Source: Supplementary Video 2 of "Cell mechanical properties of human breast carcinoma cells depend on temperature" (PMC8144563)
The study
The authors pull on fibronectin-coated superparamagnetic beads (4.5 µm) bound to the surface of living MCF-7 or MDA-MB-231 cells, at set temperatures from 25 to 45 °C and with or without cytoskeletal drugs, and track the bead to derive creep compliance and fluidity.

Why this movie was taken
It is a representative MCF-7 cell measured at the beginning of an experiment at 25 °C, one of a set used to compare cells early and late in a session of up to 40 min, at the lowest and highest temperatures. Single panel, greyscale transmitted light, no fluorescent marker; 40-fold magnification. The small dark round object is the bead; the large dark cone is the tweezer's needle tip, placed 20 to 50 µm from a bead. The protocol is one constant 1 nN force pulse for 2 s, then 2 s recorded with the force off; the frame interval and the force-on frame are not stated. Scale bar 10 µm.

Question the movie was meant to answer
How do the bead and the cell behave during the force protocol, and what does the cell's morphology look like at this stage of the experiment?

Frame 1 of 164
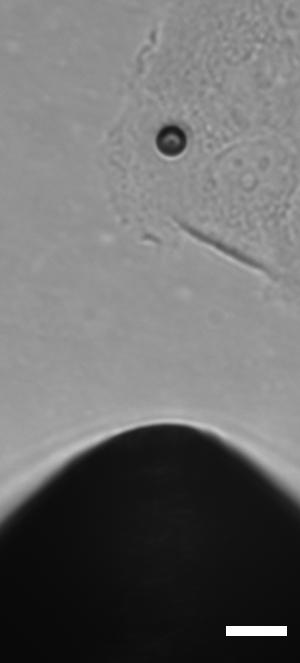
This MCF-7 epithelial cancer cell is well spread and adherent, with no rounding or blebbing, as expected for a healthy cell early in the session. Its nucleus, with several nucleoli, is surrounded by granular, organelle-rich cytoplasm. Toward the free side the cell thins into a smoother lamella ending in a faint, irregular margin with small folds, probably ruffles. The side facing the needle has a straight, sharp border that may be a tensed, actin-supported edge or an upturned fold; without an actin label I can't say which.

The bead sits over the lamella, several micrometres from the nucleus. Its fibronectin coat should engage integrins, which connect through adaptors such as talin and vinculin to cortical actin. Pulling on it therefore tests a crosslinked, myosin-tensed network: elastic elements store deformation, while crosslinker unbinding and filament turnover let it flow. Creep under force and recovery afterwards will separate these contributions, and at 25 °C motor and binding kinetics should be slower than at 37 °C.

The needle tip lies roughly 45 µm away, so the pull will be directed across the lamella toward the straight border. One frame cannot show whether force is on; this position serves as the reference for later displacement.

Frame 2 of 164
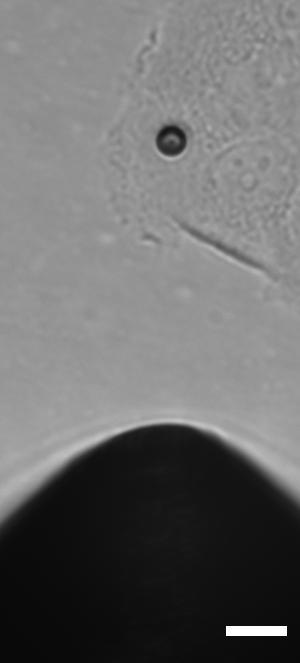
The cell did not visibly change over this interval: the bead keeps its place on the lamella, and the nucleus, the granular cytoplasm and the straight border facing the needle all hold their positions. The bead's anchorage is therefore steady, with no visible slip or drift, as expected if its integrin links to cortical actin are intact, although a single interval is a weak test.

Cells pulled this way in other studies usually show a quick, largely elastic displacement when force arrives, followed by slower creep. No such step toward the needle appears here, so the pulse has probably not begun, but a displacement too small to see by eye cannot be excluded. In companion recordings from this study the bead is pulled for 46 to 47 frames; if that is the 2 s pulse and the frame rate is the same here, only about 43 ms has passed, too short for ruffling or actin remodelling to alter the cell's outline visibly.

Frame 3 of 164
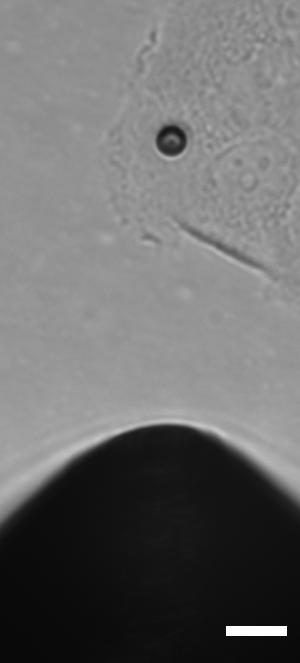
The cell again shows no visible change: the bead stays at its site on the lamella, the nucleus and its nucleoli hold their positions, and the folded free margin and straight border keep their shape. The lamella is therefore still in mechanical balance at the bead, with no sign of the network stretching toward the needle.

This stillness does not mean that the cortex is inactive. Myosin motors and crosslinkers are probably still cycling beneath the bead, but the motion they cause over so short a time would usually be in the nanometre range, well below what can be seen here. The needle tip is also stationary, so a later shift of the bead toward it could be read as the cell yielding, provided the bead does not slip or roll on its integrin attachments. The pulse has probably still not begun.

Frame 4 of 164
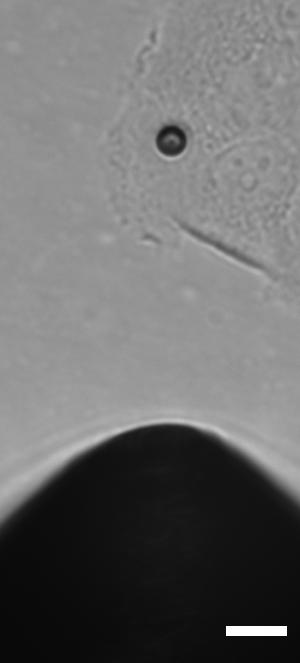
The cell shows no change that rises above frame-to-frame flicker. The bead stays seated on the lamella at the same distance from the nucleus, and the nucleoli, granular cytoplasm and ruffle-like margin hold their places. The straight border facing the needle also keeps its length and angle, so the cell shows no sign of that side being drawn toward the tip.

The bead's adhesions are therefore still holding it on an undeformed cortex, which fits a pulse that has not yet started. A very stiff attachment under load could look the same by eye, so the onset of force remains unknown. The only faint differences lie along the needle's outline and are too small to count as movement, so the tip remains a usable reference for the bead's later displacement.

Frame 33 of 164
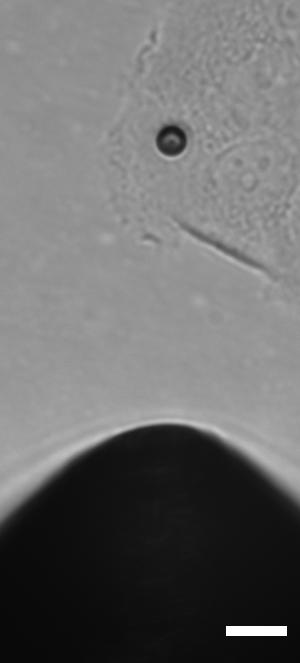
The lamella is still holding the bead in mechanical balance, now over a much longer interval. The bead keeps its distance from the nucleus and the needle to within about 0.02 µm, while a faint out-of-focus particle in the medium drifts by roughly 2.5 µm. The bead is therefore tethered to the cell, probably through integrins linked to the actin cortex, although the frames cannot show those links.

The straight border, ruffle-like margin and nucleoli also hold their positions, so neither the lamella nor the cell interior shows signs of strain or visible reshaping. A sustained 1 nN pull would usually produce a step and creep well above this level, so the pulse has probably still not begun. These frames then serve as an unloaded baseline, lasting roughly 1.4 s at about 43 ms per frame, and they put the resting jitter of the bead far below the displacement expected under load.

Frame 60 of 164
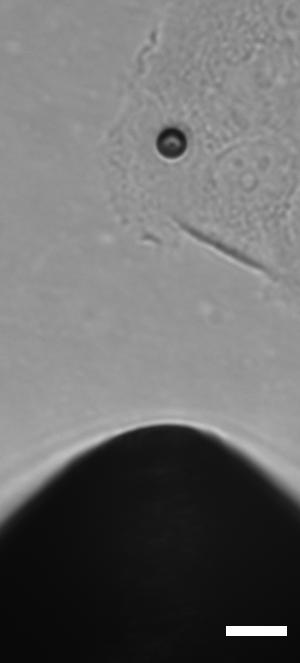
The lamella yields at the bead: after one more still frame, the bead starts moving toward the needle at frame 35, covers about 0.17 µm in the first five frames, then creeps on more slowly, at about 10 nm per frame, to roughly 0.38 µm by frame 60. The nucleus and straight border shift by no more than about 0.02 µm, so this is displacement relative to the cell, not stage drift. The abrupt onset after a flat baseline and the direction toward the tip indicate that the pulse has begun, though the movie carries no force marker and an active pull by the cell cannot be strictly excluded.

The bead probably drags on the actin cortex through its integrins. Stretched elastic elements would account for the fast start, and crosslinker unbinding and filament rearrangement for the continuing creep. MCF-7 beads pulled with 1 nN on a similar set-up at 37 °C also followed a weak power law in time (PMC7417586). If the full 1 nN is acting, the attachment site resists with about 2.7 nN per µm so far and is still giving way. Slight rolling, or slip on the adhesions, could contribute; how far the bead returns after release will help separate stored elastic strain from permanent displacement.

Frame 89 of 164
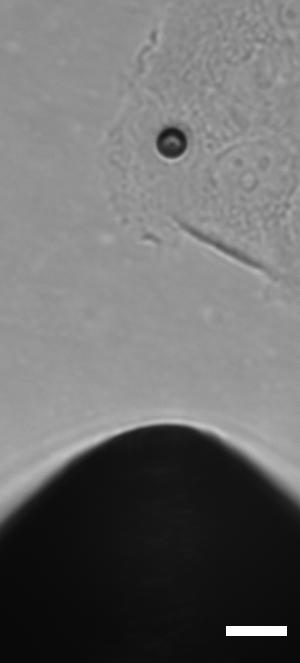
The lamella first yields further and then springs back. The bead creeps on toward the needle, slowing from about 9 to 7 nm per frame, and reaches about 0.52 µm from its start at frame 82. It then reverses abruptly, losing about 0.1 µm in two frames and about 0.16 µm by frame 89, where it sits some 0.36 µm out, close to where it was at frame 60.

The force was therefore probably switched off after frame 82. The pull lasted 48 frames, close to the 46 to 47 frames in companion recordings, as expected for the 2 s pulse. During loading the decelerating creep fits a network whose crosslinkers and filaments rearrange over a broad range of timescales. At release, the fast return is probably the elastic recoil of stretched actin filaments and crosslinks; viscous drag and slower relaxation spread the rest over later frames. Peak displacement implies an apparent resistance near 2 nN per µm, assuming the nominal 1 nN.

The cytoplasm on the trailing side of the bead is dragged by only about 0.03 to 0.04 µm at the peak and moves partly or fully back afterwards, while the straight border ahead does not measurably follow. Deformation thus falls off steeply away from the bead, and the cell shows no visible retraction or blebbing.

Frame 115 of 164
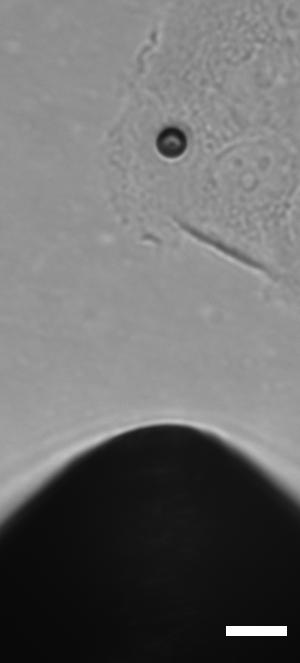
The lamella continues to recover, ever more slowly: the bead moves back from about 0.37 µm to 0.30 µm from its start, at about 4 nm per frame at first and 1.5 nm per frame by the end. The slow return after the fast recoil is probably stored elastic strain working against a network that has to slide, unbind and rebind its crosslinkers, so it takes about half a second or more rather than a few frames.

The bead has now given back just over 40 percent of its peak displacement, and the return is flattening well short of the starting point. The load is therefore probably off, and part of the deformation was dissipated while the force was on. Cells pulled with single 1 nN pulses in an earlier magnetic tweezer study also recovered only partly (PMC7417586). Network rearrangement, or rolling and slip of the bead on its integrins, could each leave such an offset.

The nucleoli, straight border and ruffle-like margin hold their places by eye, so the cell remains spread without visible retraction or blebbing.

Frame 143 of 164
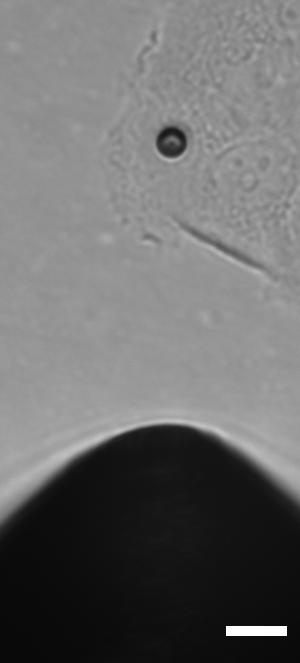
The lamella has almost finished recovering and keeps the bead at a residual offset. The bead moves back by only about 0.01 to 0.02 µm, from 0.30 to about 0.29 µm from its start, while the faint particle in the medium drifts by just under 1 µm. The bead is therefore still tethered, and the cortex shows neither further yielding nor a second recoil.

At about 42 ms per frame, 2 s of force-off time ends near frame 130, so the offset has already outlasted the protocol's recovery period. About 55 percent of the peak displacement remains. The flat trace argues that the elastic strain still driving the return is nearly spent, and that crosslinkers have probably rebound in a rearranged network. Rolling or slip of the bead during the pull would leave the same offset, and a much slower recovery over many seconds cannot be excluded.

The nucleus, straight border and ruffle-like margin look unchanged, so the cell stays well spread, without visible retraction or blebbing.

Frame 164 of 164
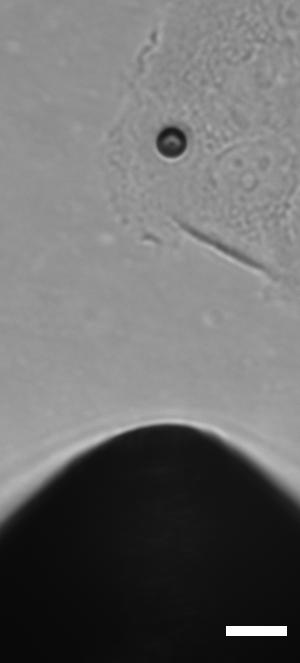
The lamella ends the recording with the bead at a stable residual offset, about 0.28 µm toward the needle; any further return over this interval is about 0.01 µm. The faint particle in the medium has drifted by about another 0.7 µm. The bead's tether, probably integrins bound to cortical actin, has therefore survived the whole recording without detaching.

The cell has recovered a little under half of the peak displacement of about 0.52 µm, more than 3 s after the probable release. It thus behaved viscoelastically: it stored part of the deformation and returned it, and dissipated the rest, probably through crosslinkers rebinding in a rearranged network, although bead rolling or slip could mimic this.

The nucleus and straight border look as they did at the start. The ruffle-like upper margin has crept inward by about 0.08 µm over the recording, too little to see by eye; it did so steadily from the unloaded frames onward, so this is probably ordinary slow movement of the edge rather than a response to the pull. This early-session cell remains spread, without visible blebbing, rounding or retraction.

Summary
This spread MCF-7 cell tethers the bead to its thin lamella, probably through integrins linked to cortical actin. Crosslinks and myosin tension let that network both store deformation and flow. The bead is still, to within about 0.02 µm, until frame 34. From frame 35 it moves about 0.17 µm toward the needle in five frames, then creeps on at a slowing rate to about 0.52 µm at frame 82. It then springs back by about 0.1 µm in two frames, recovers ever more slowly with a time constant near 13 frames, and levels off about 0.28 µm from its start through frame 164.

The pulse therefore probably spans frames 35 to 82. Beads in three companion recordings are pulled for 46 to 47 frames, which supports reading these 48 frames as the 2 s pulse. Frames are then about 42 ms apart and the movie lasts nearly 7 s, with about 3.4 s after release. Peak displacement implies an apparent resistance near 2 nN per µm, assuming the nominal 1 nN.

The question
The movie answers this clearly for bead behaviour in outline, and partly for mechanics. The bead holds still (frames 1 to 34), creeps under probable force (35 to 82), recovers a little under half its displacement, then plateaus to frame 164. The cell thus behaves viscoelastically, with a residual offset; cells given single 1 nN pulses in an earlier magnetic tweezer study also recovered only partly (PMC7417586). Morphology is clear at this resolution for the part of the cell in view: it stays spread, with steady nucleoli and straight border, and no blebbing, rounding or retraction. Force timing is inferred from bead motion, compliance needs the calibrated force and contact geometry, and one cell cannot show changes over a session or with temperature.

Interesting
First, just over half the displacement persists to the end of the recording, with only about 0.02 µm of further recovery over the last 2 s. Crosslinkers may have rebound in a rearranged network, or the bead may have rolled or slipped. I am confident of the offset, unsure of its cause. Repeated pulses, with labelled actin and an asymmetrically marked bead, would separate these.

Second, deformation falls off steeply from the bead. At peak pull the cytoplasm some 7 to 10 µm behind the bead follows by only about 0.03 to 0.04 µm, less than a tenth of the bead's movement, and goes partly or fully back. The nucleus follows by at most about 0.02 µm and the straight border not measurably. I am confident of the steep decay, less so of the smallest values, which are near the tracking noise. Tracking small markers or labelled mitochondria at increasing distances from the bead would map it.

Third, the straight border facing the needle differs from the irregular free margin and keeps its shape throughout, while the ruffle-like upper margin creeps inward by about 0.08 µm, steadily from before the pull. The border could be a contractile actin bundle stiffening that side, or a simple fold. I am confident of the contrast, but its identity is a guess. Labelling actin and myosin, cutting it with a laser, and pulling beads at different distances from it would test this.

